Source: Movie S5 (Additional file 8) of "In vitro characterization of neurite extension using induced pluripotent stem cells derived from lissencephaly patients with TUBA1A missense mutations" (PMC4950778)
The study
The authors make induced pluripotent stem cells (iPSCs) from two lissencephaly patients with different alpha-tubulin (TUBA1A) mutations, turn them into neural progenitor cells grown as neurospheres, and compare the neurites of the differentiating cells with those of control cells.

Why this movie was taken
It is the Patient A film (heterozygous p.N329S; which clone is not stated) in a set that also has control (201B7) and Patient B films. Progenitors carrying EGFP (green; CAG promoter, PiggyBac vector) were re-aggregated with the human glial line GDC90 for 24 h, about 2,500 progenitors to 7,500 glia, then plated on Matrigel in differentiation medium. The glia act as a scaffold; only green is shown, so they are not expected to be visible. Single panel, IncuCyte imaging every 4 h; the printed clock runs from day 0 to day 7. Scale bar 300 µm.

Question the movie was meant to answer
What do the EGFP-labelled Patient A cells do after the sphere is plated with glia: do they extend neurites, how far and in what directions, and do cell bodies move?

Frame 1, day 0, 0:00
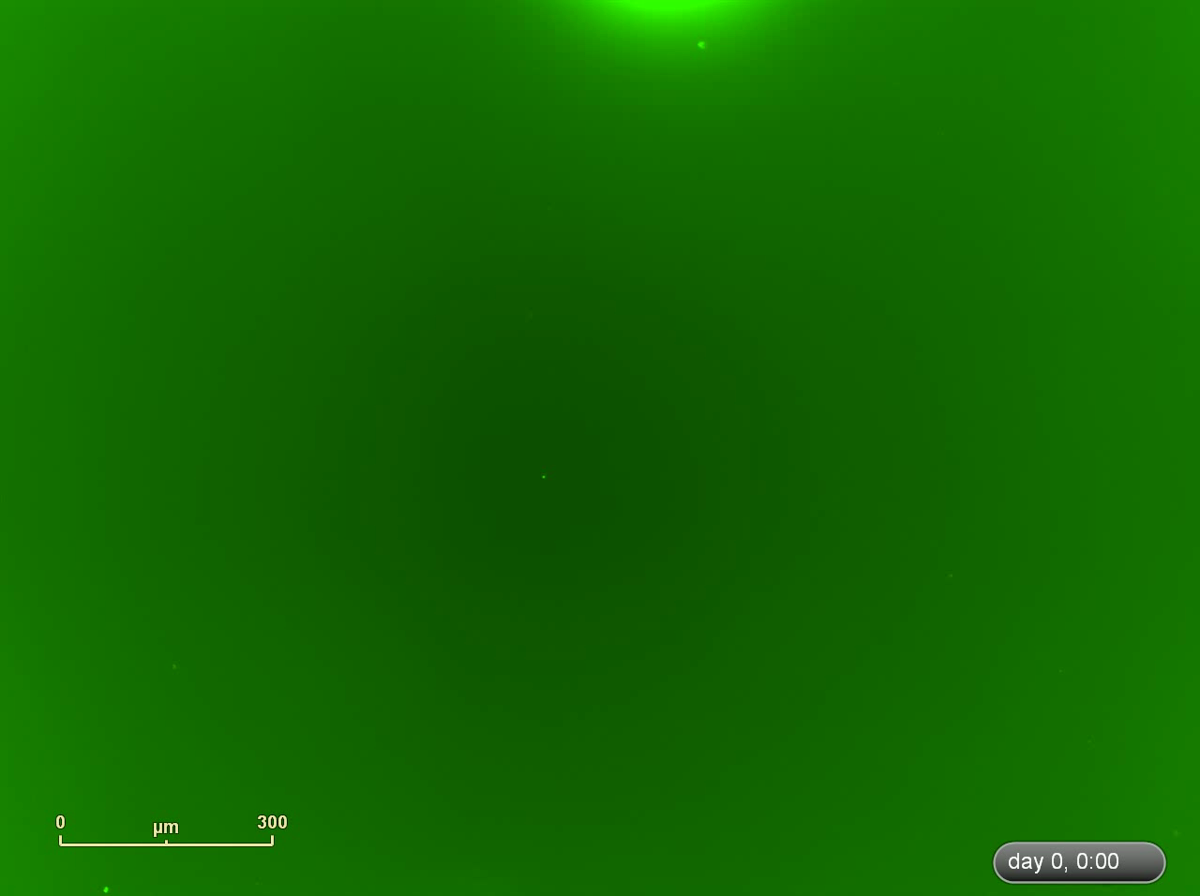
The EGFP-labelled cells are neural progenitors from a lissencephaly patient, packed with unlabelled GDC90 glia into a sphere. The CAG promoter is active in progenitors and neurons alike, so EGFP traces cell shape but does not report neuronal fate. As such progenitors differentiate, they normally send out neurites: actin-rich growth cones grip the substrate, here Matrigel and probably glial surfaces, while microtubules of alpha/beta-tubulin dimers fill the shaft, stiffen it and carry cargo. Microtubules also couple the nucleus to the leading process when a neuron migrates, the step thought to fail in lissencephaly. These cells carry TUBA1A p.N329S on one allele, so normal and mutant alpha-tubulin are probably both made, alongside other isotypes. The film asks whether that mixed pool still supports long neurites and moving cell bodies.

For now the labelled cells remain together in the sphere, only the margin of which enters the field, as an intense dome with a diffuse halo. No neurite crosses the open substrate, as expected just after plating, although out-of-focus glow from the thick sphere could hide very short ones. A small spot about 50 µm from the margin may be a stray cell or debris. The unlabelled glia cannot be followed, so their arrangement is unknown.

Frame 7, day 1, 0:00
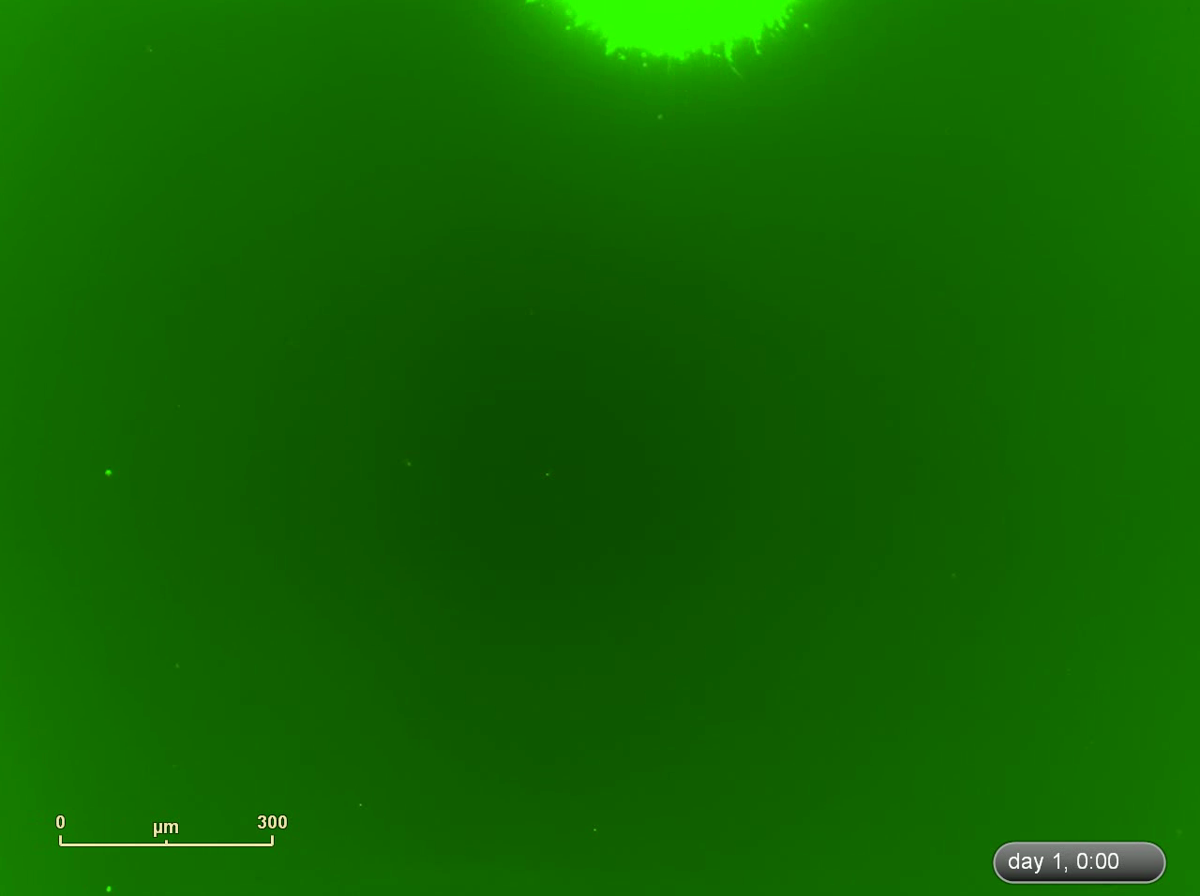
The sphere has attached and is spreading, and its margin cells are testing the Matrigel with short processes. The labelled margin advances about 50 µm in the day, an approximate figure because the first frame was blurred. It also sharpens, as expected when cells flatten into the focal plane. Integrin-based adhesion to laminin-rich Matrigel probably drives this, with unlabelled glia possibly pulling cells outward; crowding and division could add to it.

One process appears by 8 h but is not resolved at 12 h. A fringe is clear from 16 h, pointing mostly outward into open substrate. The longest process, roughly 50 µm at 20 h, is gone by day 1, when another reaches 30–40 µm. This turnover suggests exploratory actin-driven protrusions not yet stabilised by microtubules, so the mixed tubulin pool has not blocked initiation, but sustained elongation is untested. No cell body can be followed leaving the sphere; the small dots at its edge could be cells, process tips or debris.

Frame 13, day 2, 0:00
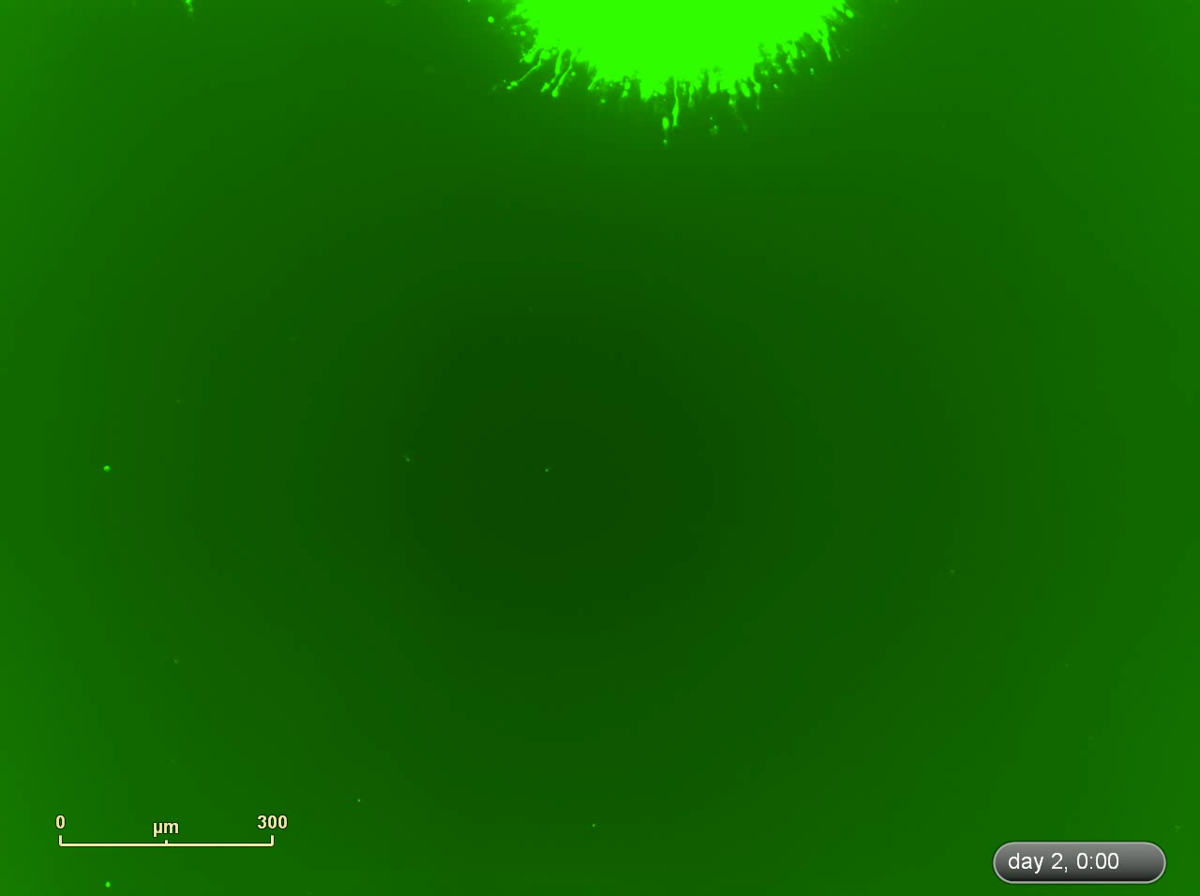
The patient's cells are now building longer-lived processes, while the labelled front keeps spreading. The margin advances about another 45 µm, a pace similar to day 1, and its fringe becomes denser, pointing mostly radially outward. The longest processes reach roughly 60–80 µm.

One process is recognisable from 8 to 20 h, its tip gaining about 40 µm, partly carried by the advancing margin. It then cannot be identified at day 2, while other processes stand out along the rim. Persistence of at least 12 h qualifies my earlier emphasis on rapid turnover: microtubules have probably entered and supported some shafts, so the mixed tubulin pool permits modest elongation.

That process ends in a swelling about 10–15 µm wide, which could be a growth cone or a small cell body behind its leading edge. By day 2 an oval, soma-sized profile lies just beyond the margin, perhaps a cell starting to leave, but no body can be followed between frames. Migration, and pulling by hidden glia, remain unproven.

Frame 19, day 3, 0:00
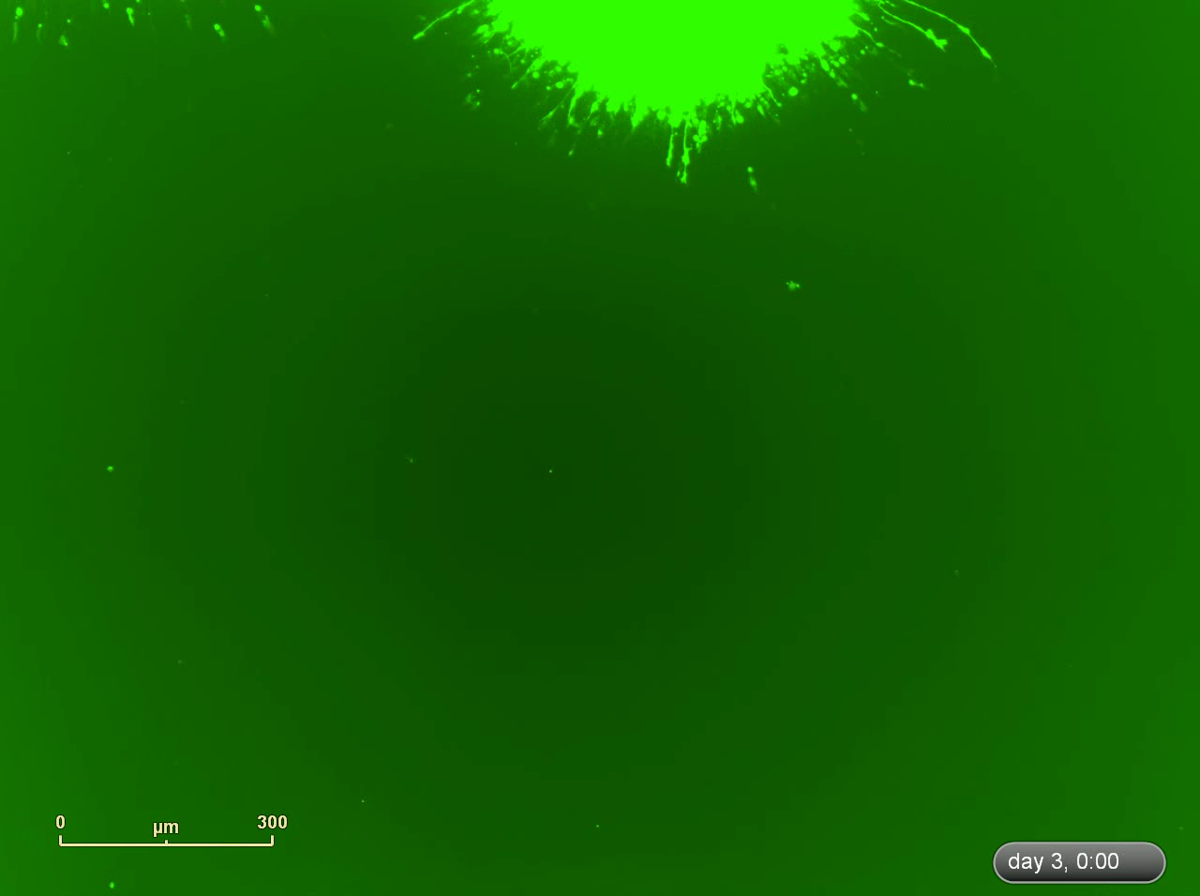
Neurite extension now outpaces spreading of the sphere: the labelled margin gains another 35–40 µm, while the longest processes reach about 170–180 µm, sweeping obliquely outward from one flank. A process there is present from 4 h, and the leading tip in that position moves outward about 90 µm by day 3, roughly 4–5 µm per hour if it is the same one. Such persistence probably reflects microtubules advancing behind growth cones, so a partly mutant tubulin pool can support long shafts. The front-facing processes reach about 90 µm, and one ends in a fork at 20 h, perhaps a splitting growth cone or two overlapping neurites.

Some cells also appear to be leaving. Two soma-sized profiles beyond the fringe at 20 h could be the two seen farther out at day 3, one about 240 µm from the margin. That one would have moved some 125 µm in 4 h, so migration is plausible, but a drifting cell or a different cell is possible. Processes entering far to one side have an unseen origin.

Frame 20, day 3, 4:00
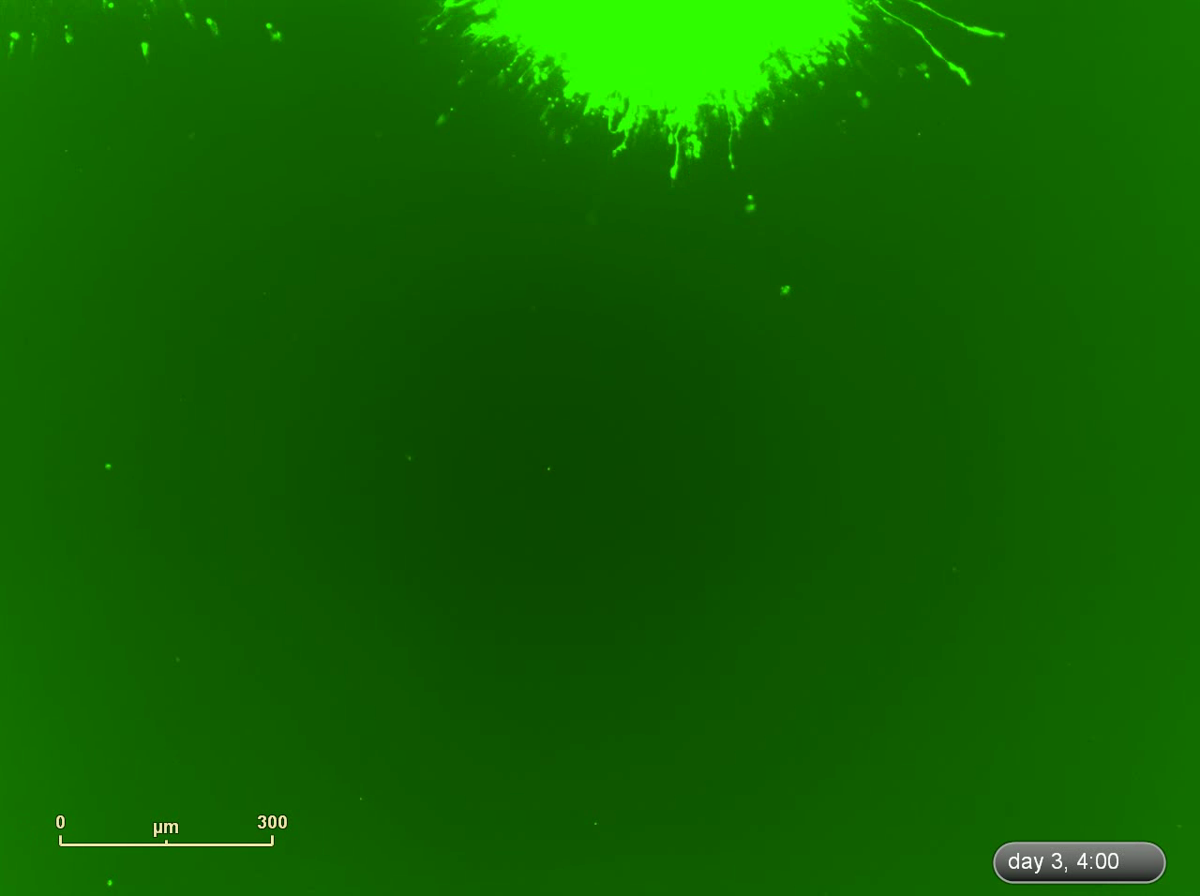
Growth cones at the margin are remodelling quickly, while the dense sphere edge hardly advances. On the flank, one of the two long processes reaches about 60 µm farther if its identity is right, roughly 15 µm per hour. The other lies along a different angle without clearly lengthening, as tension or reattachment could produce. At the front, two processes appear where there was only short fringe, one about 60 µm long and beaded. One of the earlier front pair now ends in a larger swelling about 20 µm farther out, perhaps a growth cone or a soma, while its partner and the long process on the opposite flank are no longer distinguishable. The mixed tubulin pool thus probably supports fast extension, but not every shaft is stable.

The nearer detached pair moves about 40 µm outward, consistent with migration. The farther body shifts only about 15 µm and looks lobed, so my 125 µm jump now seems less likely to be sustained migration; it may be a dying or drifting cell.

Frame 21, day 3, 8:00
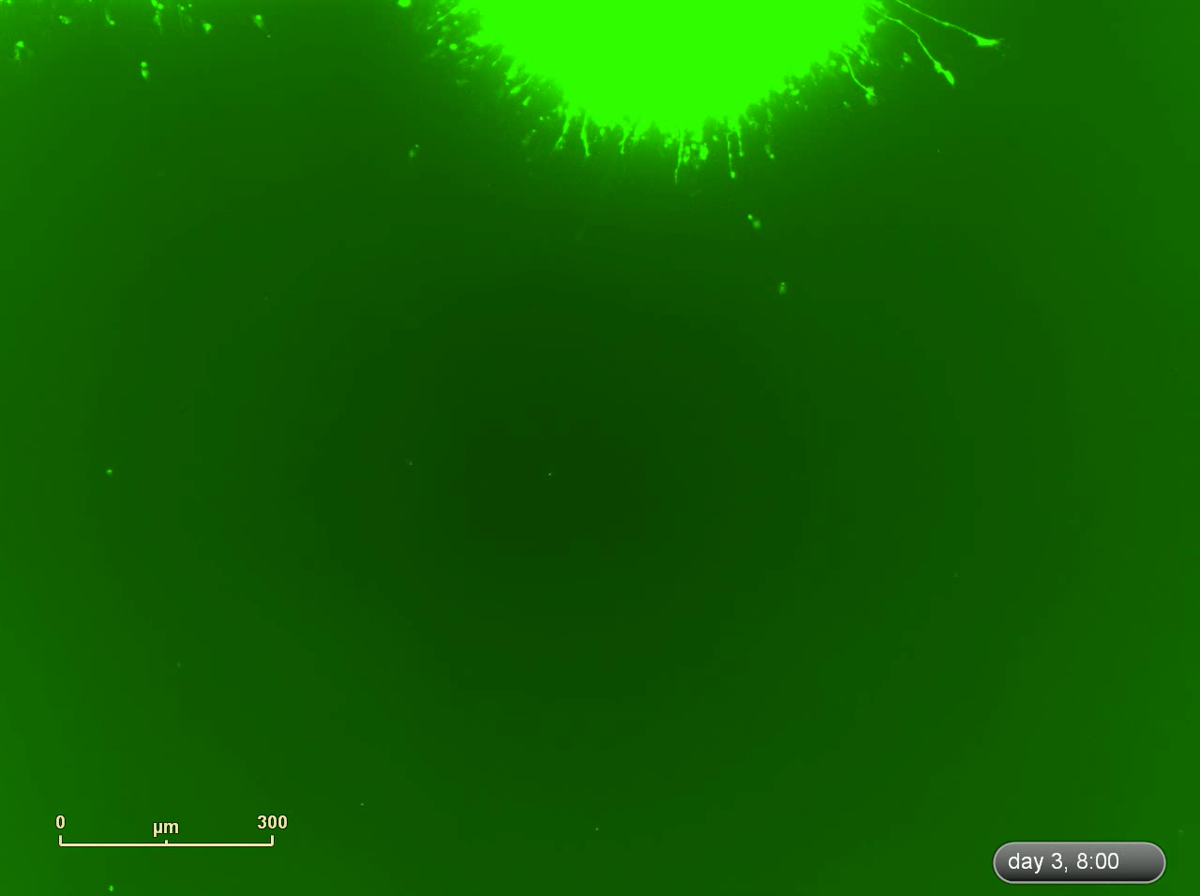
The longest neurites pause while more short ones can be seen along the margin, so outgrowth is probably proceeding in bouts rather than steadily. Several straight, roughly radial processes, up to about 50 µm long, stand along a front that was mostly short fringe, and a flank neurite about 60 µm long ends in a swelling where isolated spots lay before. The dense front also seems to jump 10–20 µm, but the glow around the sphere nearly doubles in this one frame and the control film brightens at the same clock time, so imaging or a medium change may account for the jump and for part of the new detail.

Of the two long flank neurites, one holds its length and the other shortens by about 20–25 µm; both have broad tips, as paused growth cones often do. Actin and adhesion changes probably set these pauses while microtubules hold the shafts, so stalling need not reflect mutant tubulin. The front process that ended in a swelling now has a thin tip, so its swelling was more likely transient than a soma.

Beyond the margin, the nearer pair moves about 20 µm outward, slower than before, while the farther body shifts slightly back, consistent with drift or wandering. On the opposite flank, a soma-sized profile lies about 60 µm farther out, possibly a migrating cell if its identity is right.

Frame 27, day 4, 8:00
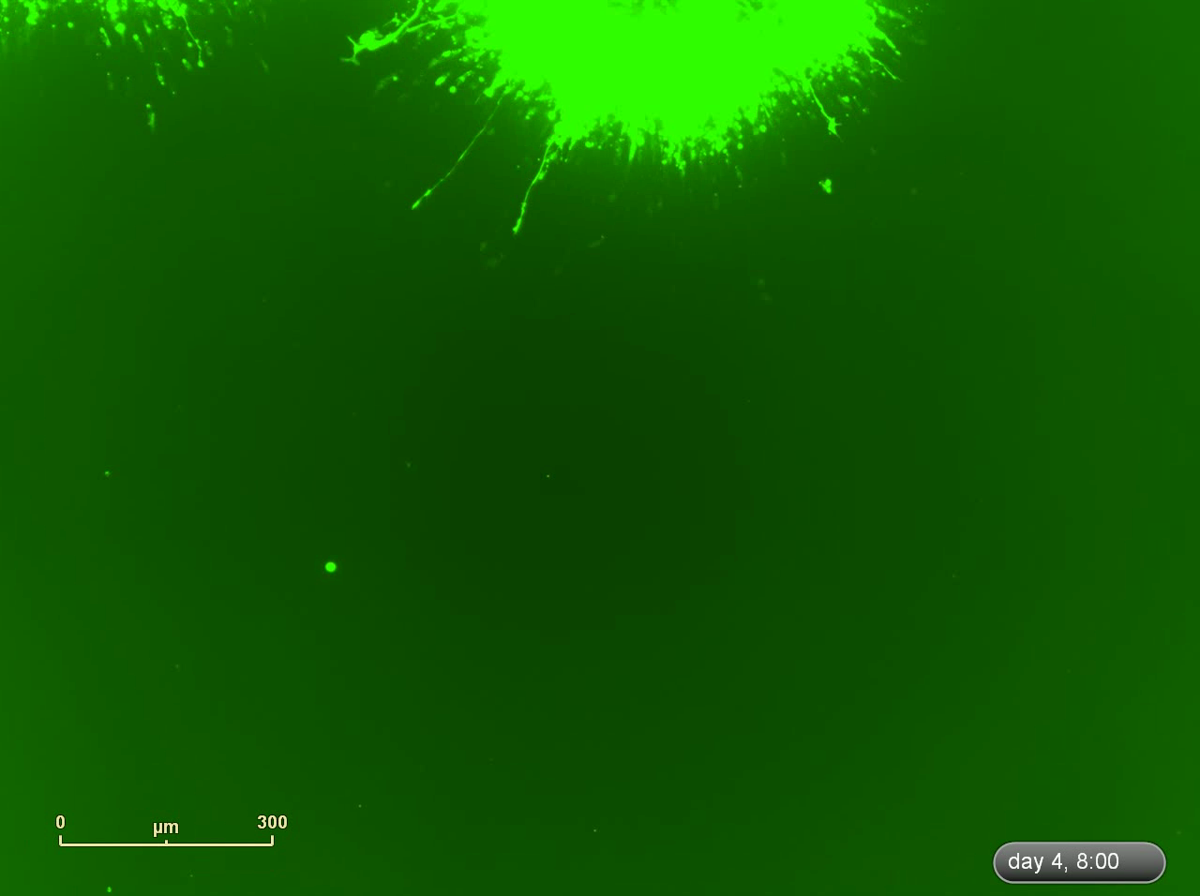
The patient's differentiating cells are replacing one set of long neurites with another, so outgrowth is sustained across the sphere but not in each shaft. Of the two earlier flank neurites, one is gone by day 3, 12:00. The other turns and gains about 45 µm by 16:00, but its shaft thins into beads behind a broad tip by 20:00 and is gone by day 4, 0:00; beading before loss suggests local breakdown or retraction more than a change of focus. Facing open substrate, two new radial neurites reach about 145 and 190 µm. The longer gains about 55 µm, then 30 µm, over successive 4 h steps; the other advances, swings sideways without lengthening, then resumes. This fits growth cones alternating traction and pause while microtubules extend behind them, so the mixed tubulin pool still permits fast elongation. Farther round, a thick, branched process lengthens and may be a bundle.

The nearer pair of cell bodies hovers within about 35 µm and then vanishes, weakening my migration reading, while the farther body fades in place, perhaps dying. Another, spindle-shaped body moves about 75 µm outward between 16:00 and 20:00 with a short process pointing ahead, as a migrating neuron would, then stalls and becomes lobed. A round body appears far out without a trail, so it probably settled from the medium.

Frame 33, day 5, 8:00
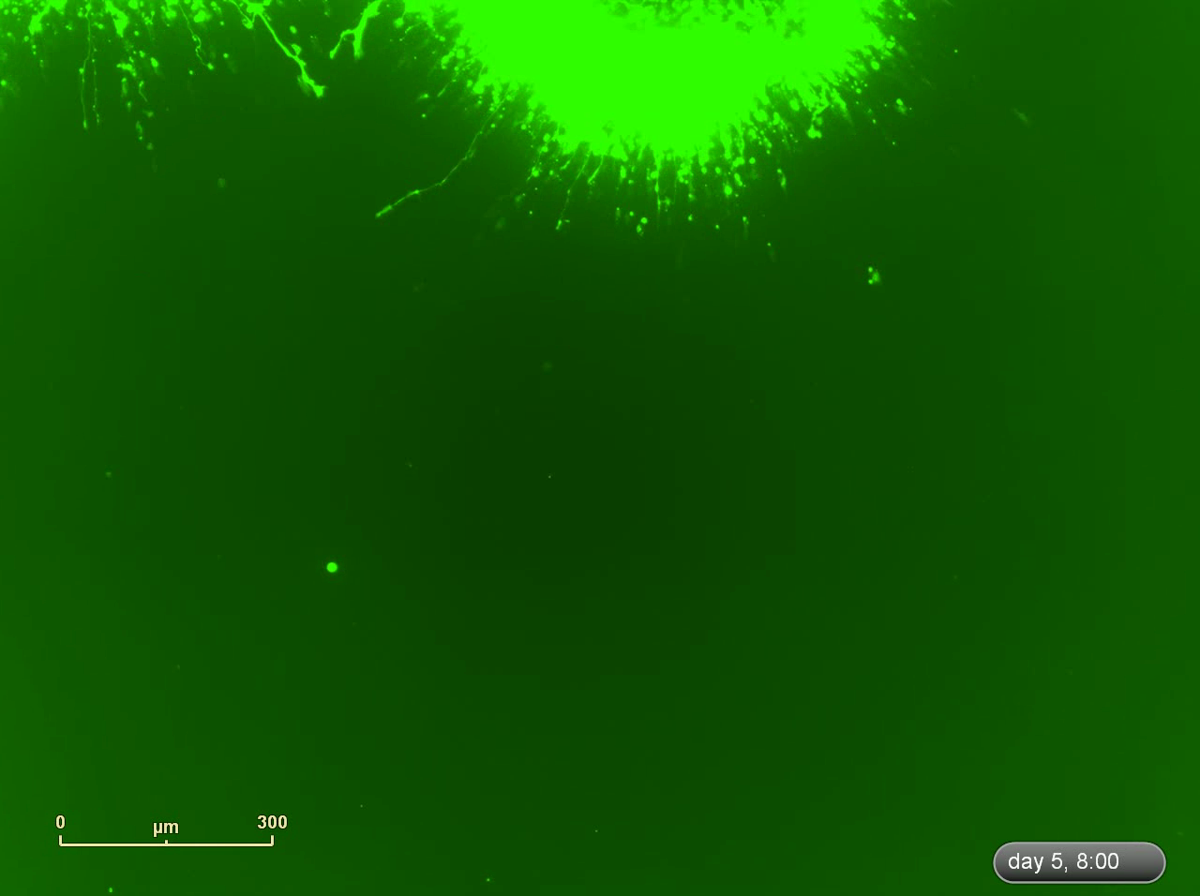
The patient's differentiating cells now send many thin neurites from the front, while the two long radial ones part ways. One survives with a bend and little net lengthening, its tip moving about 50 µm, mostly sideways, as when a growth cone turns on new adhesions. The other creeps about 35 µm to a broad tip by 20:00, becomes a row of beads by day 5, 0:00, then fades, suggesting breakdown along the shaft. A front neurite about 100 µm long is seen only at 12:00. After 20:00 dense radial processes and round spots reach roughly 100 µm; the spots could be growth cones, varicosities or small somata. Such turnover need not reflect mutant tubulin.

The sphere's interior, until now almost uniformly bright, opens dark gaps from about 20:00, covering roughly a seventh of it by day 5, 8:00. Cells there are probably thinning out by spreading, dispersal or death, which the label cannot separate.

A thick process from the neighbouring labelled mass grows about 90 µm in 12 h toward the flank's thick process, with no visible join.

The detached body moves about 145 µm outward in bursts, elongating along its path at 12:00, so its earlier stall was a pause. Migration is likelier, though its lobed shape could mean fragmentation.

